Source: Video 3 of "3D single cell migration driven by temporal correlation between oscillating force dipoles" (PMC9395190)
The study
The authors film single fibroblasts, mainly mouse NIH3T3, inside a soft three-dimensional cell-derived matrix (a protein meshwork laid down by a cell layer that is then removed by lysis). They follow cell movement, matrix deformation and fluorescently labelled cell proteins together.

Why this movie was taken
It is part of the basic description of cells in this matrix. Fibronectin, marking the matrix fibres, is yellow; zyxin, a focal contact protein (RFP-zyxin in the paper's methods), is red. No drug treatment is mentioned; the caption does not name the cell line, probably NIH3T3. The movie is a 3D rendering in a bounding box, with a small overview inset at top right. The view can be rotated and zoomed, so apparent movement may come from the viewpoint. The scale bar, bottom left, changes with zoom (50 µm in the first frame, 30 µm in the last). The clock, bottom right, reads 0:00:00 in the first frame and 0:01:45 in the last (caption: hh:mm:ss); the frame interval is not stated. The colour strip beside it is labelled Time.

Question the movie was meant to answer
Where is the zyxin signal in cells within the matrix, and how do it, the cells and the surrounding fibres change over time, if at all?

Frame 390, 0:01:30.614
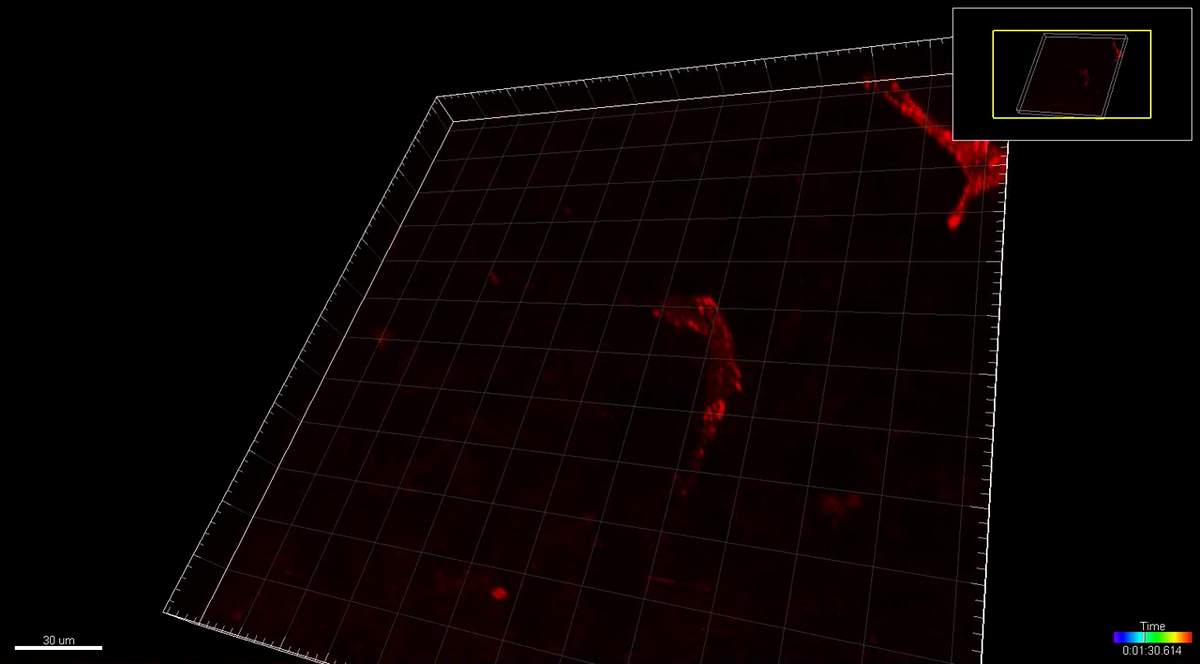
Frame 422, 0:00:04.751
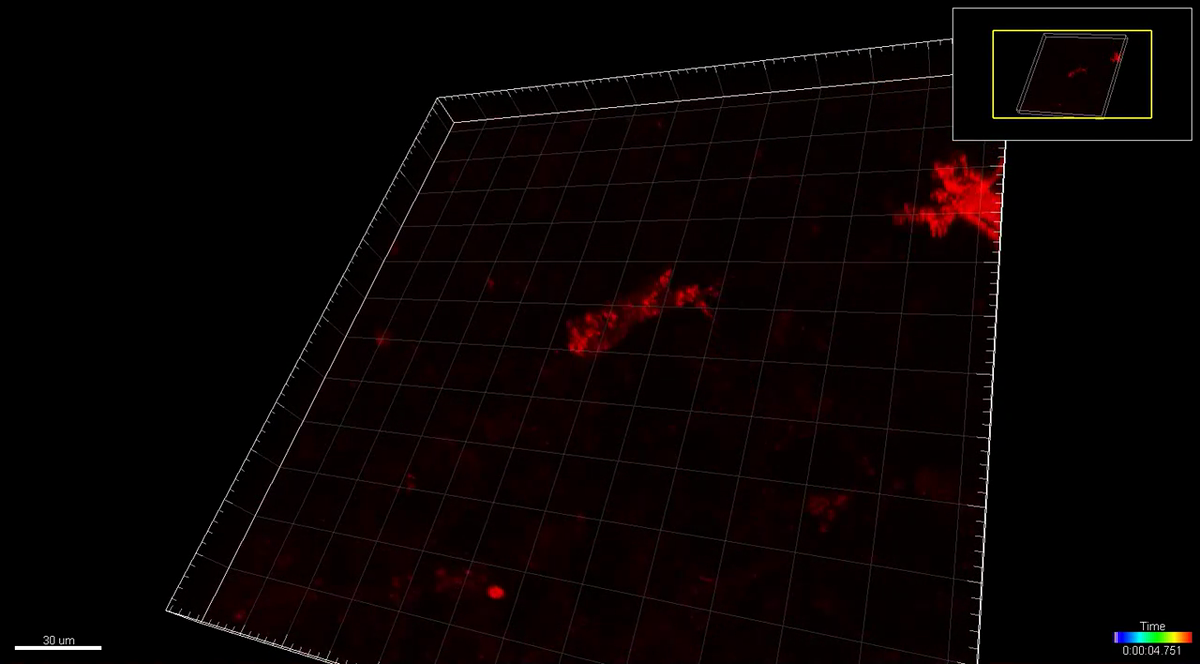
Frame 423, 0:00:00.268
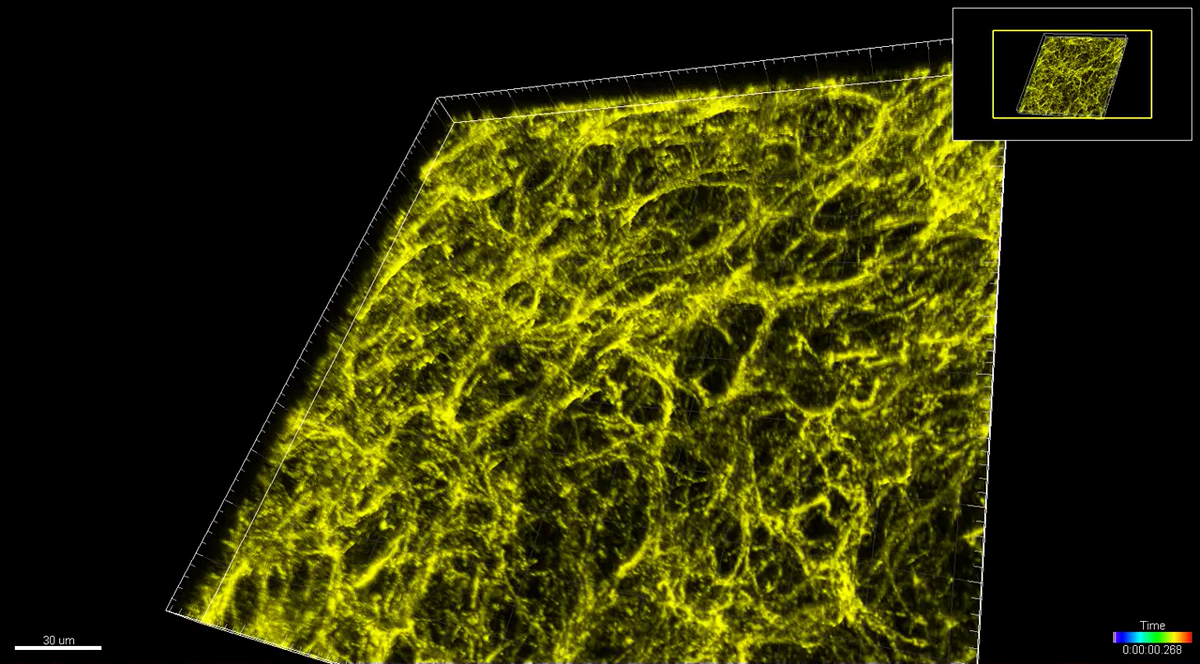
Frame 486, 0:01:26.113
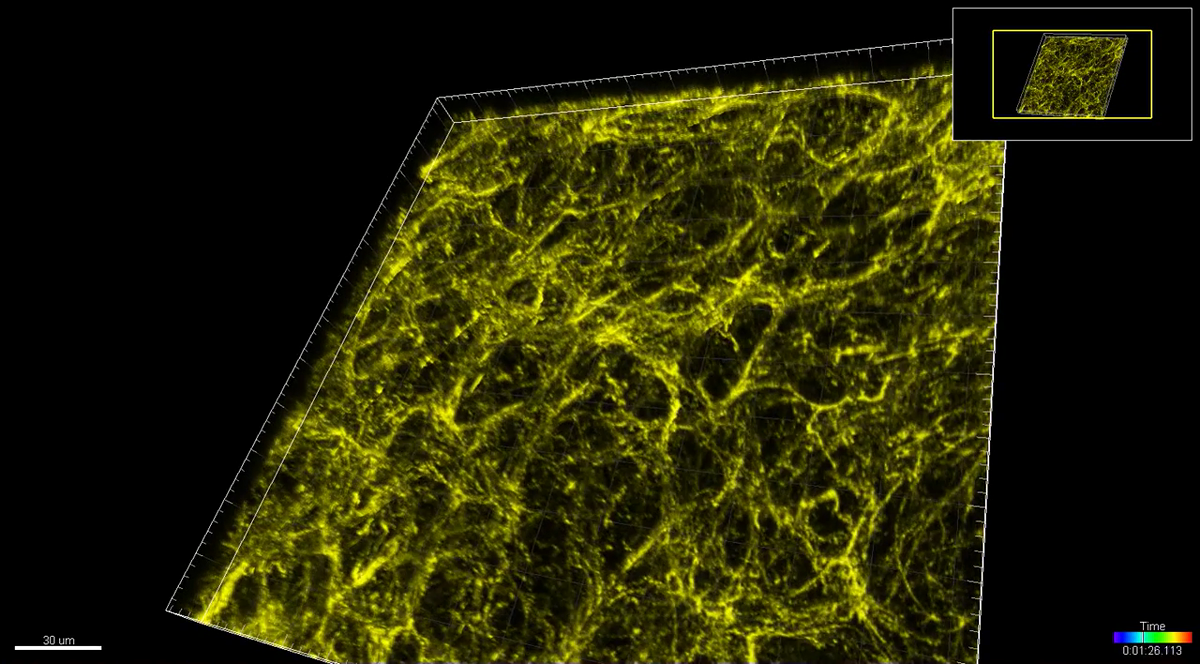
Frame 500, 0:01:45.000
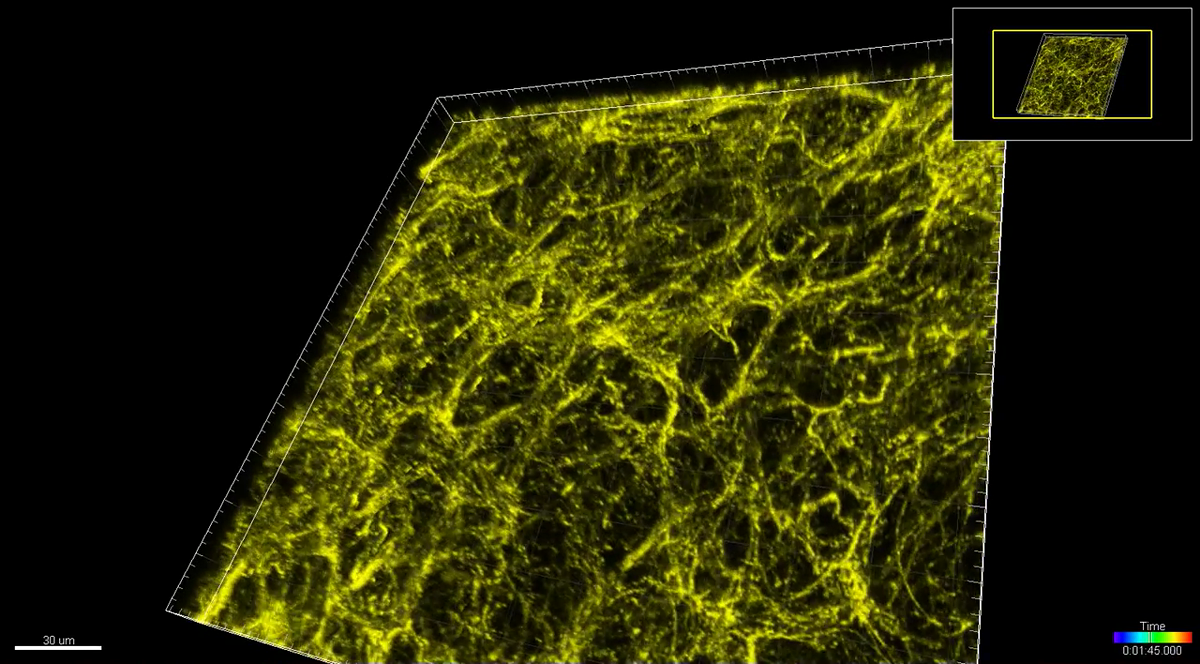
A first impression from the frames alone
The retreating rear sits on a new fibronectin knot when it forms, then leaves the knot behind permanently. Seen: the knot is absent at about 0:07 (frame 428) and bright and star-shaped at about 0:26 (frame 442). At about the same clock time the tip of the zyxin-marked rear lies almost exactly there (frame 343). By about 0:46 the rear has moved on by roughly 10 µm, but the knot has not followed or dissolved, and it is still visible at 1:45. Established: focal contacts couple contraction to fibronectin, and fibre networks can deform plastically. Inference: the rear drags fibres inward until its contacts let go, and the fibres stay bundled. The knot would then record a detachment site, a mark that later cells might read. The earlier notes placed the knot beside the rear; the near coincidence in place and time is stronger than that. Local deposition or exposure of fibronectin would look similar.

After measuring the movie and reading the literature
Bright fibronectin bundle remains where fibroblast rear let go
In one filmed fibroblast, matrix fibres at the spot its rear vacated became a bright, compact bundle that stayed for the rest of the recording, but the movie cannot show whether this is a lasting deformation or fibres resting where they were before the cell came.

The claim that the knot is permanent cannot be tested here: the cell overlies the site from the first frame, and force is never removed. A lasting knot is seen in 1 of 3 assessable cells: one here, none in Videos 1 and 8.

The knot itself is real. Relative fibronectin falls from 1.75 to 0.95, climbs to about 3 by 0:26 and holds. It is the strongest lasting gain in the field, although weaker gains exist, one where I saw no cell pass. In two-channel frames it is followed to 3:47, twice as long as claimed. The clock is labelled in seconds; minutes are more plausible, by inference.

The description needs correcting. The reader's red frames have a different viewpoint. Red frames 402-422 match the yellow view, and frames 317-323 show both colours. The site is poorest in fibronectin about when zyxin sits on it, and brightens as zyxin leaves. At 0:26 the trailing edge borders the knot, so the coincidence in place and time holds. The bright band steps along with the rear for three time points and then stops, although frame-to-frame shifts of the network blur these steps. Zyxin and fibronectin are opposed only on the knot side of the cell; the relation vanishes farther forward.

Local gathering at an adhesive rear, released on detachment, fits best, at about even odds. Cause and mechanism are untested. Fibres 10-21 µm away do not converge while the knot forms, and the same measure detects an imposed inflow. Slight outward motion is no evidence of recoil, since it also appears long afterwards. Closer in, optical flow was inconsistent. Refilling of the space the cell body occupied would look similar, and would persist equally. Deposition cannot be excluded, because the display saturates and no matching loss was found around the knot.

Video 1 has the missing baseline. Fibres on the path are pulled by up to about 25 pixels and return to within about 5 of drift, with no path-specific knot; but one pore rim did not regain its shape and drift was uneven. In Video 8, gathering at the rear loosens, judged by eye.

The passages and figures I opened do not mention the knot. The paper cites this very video for elastic relaxation after loss of focal contacts, and reports no hysteresis and an unchanged network after 24 h. Bundles outlasting force are established in collagen and fibrin. What remains new is one bundle behind one cell, with about a one in eight chance of being a true plastic mark.

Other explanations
1. Elastic refilling of the space the cell body occupied (about 30%): for, fibronectin minimum under the rear, near return of fibres in Video 1; against, final level 3.0 exceeds 1.75 at time 0 and the band stepped with the rear. A resting state would persist just as long, so persistence does not decide. It shades into the main reading.
2. True plastic bundling that marks the detachment site (reader's idea; about 12%; a version of the main reading with an added claim, so not summed with it): for, steady brightness to 3:47 and a pore rim in Video 1 that had not regained its shape (match 0.57-0.66 late, though the cell was still in the field); against, no path-specific knot in Video 1, loosening in Video 8, no hysteresis and unchanged network at 24 h in the paper.
3. Deposition or unmasking of fibronectin (about 10%): total within 50 px goes from 1.49 (0:00), down to 1.21 (0:11), to 1.56 (1:45), with no matching loss in the 25-50 px ring (1.42-1.45 before and after), which does not show redistribution; but intensities are saturated, shaded and projected, so mass balance is unusable either way.
4. Depth change or rendering artefact (about 10%): against, knot seen in yellow-only and two-channel passes, forward and reverse, and strongest in field; for, volumes at 0:11 and 0:16 are displaced and depth cannot be checked.

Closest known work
Nearest opened: PMC9395190 (source; passages): same movie, detachment followed by elastic relaxation. Left as new: only that in this one cell a compact bundle stays at the vacated site to the end.
PMC5635002 (opened, passages): cancer cells in collagen leave bundles that partly persist after traction is abolished; same idea of bundles outlasting force, with the force-removal test missing here; differs in matrix and in not being a migrating rear.
PMC6472805 (opened, passages): endothelial cells in fibrin and cancer cells in collagen accumulate matrix irreversibly, tested by decellularization; no cell-derived fibronectin matrix, no rear.
PMC6414652 (abstract only): adhesion failure gives sudden matrix recoil in synthetic fibres.
PMC8257581 and PMC7552779 (abstracts only): cells alter their surroundings or make fibronectin tracks that guide movement; the 'later cells read it' idea is not tested here.

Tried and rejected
Overlay of frames 343/357 on yellow frames: rejected, viewpoint differs. Convergence of surrounding fibres at 30-60 px: not found, with positive control. Reading the outward motion as recoil: dropped, because the same size appears long after formation. Dense flow at 10-40 px: inconsistent. Mass balance: unusable. Video 1 uncorrected difference map gave apparent path gains; after drift correction the path maximum is 1.26 against 1.39 below the track and 0.88 to its left, so not path-specific. Drift there was itself uneven: -7 to -13 px vertically among the three left and lower reference patches, -14 on the right. Depth: no late side view.

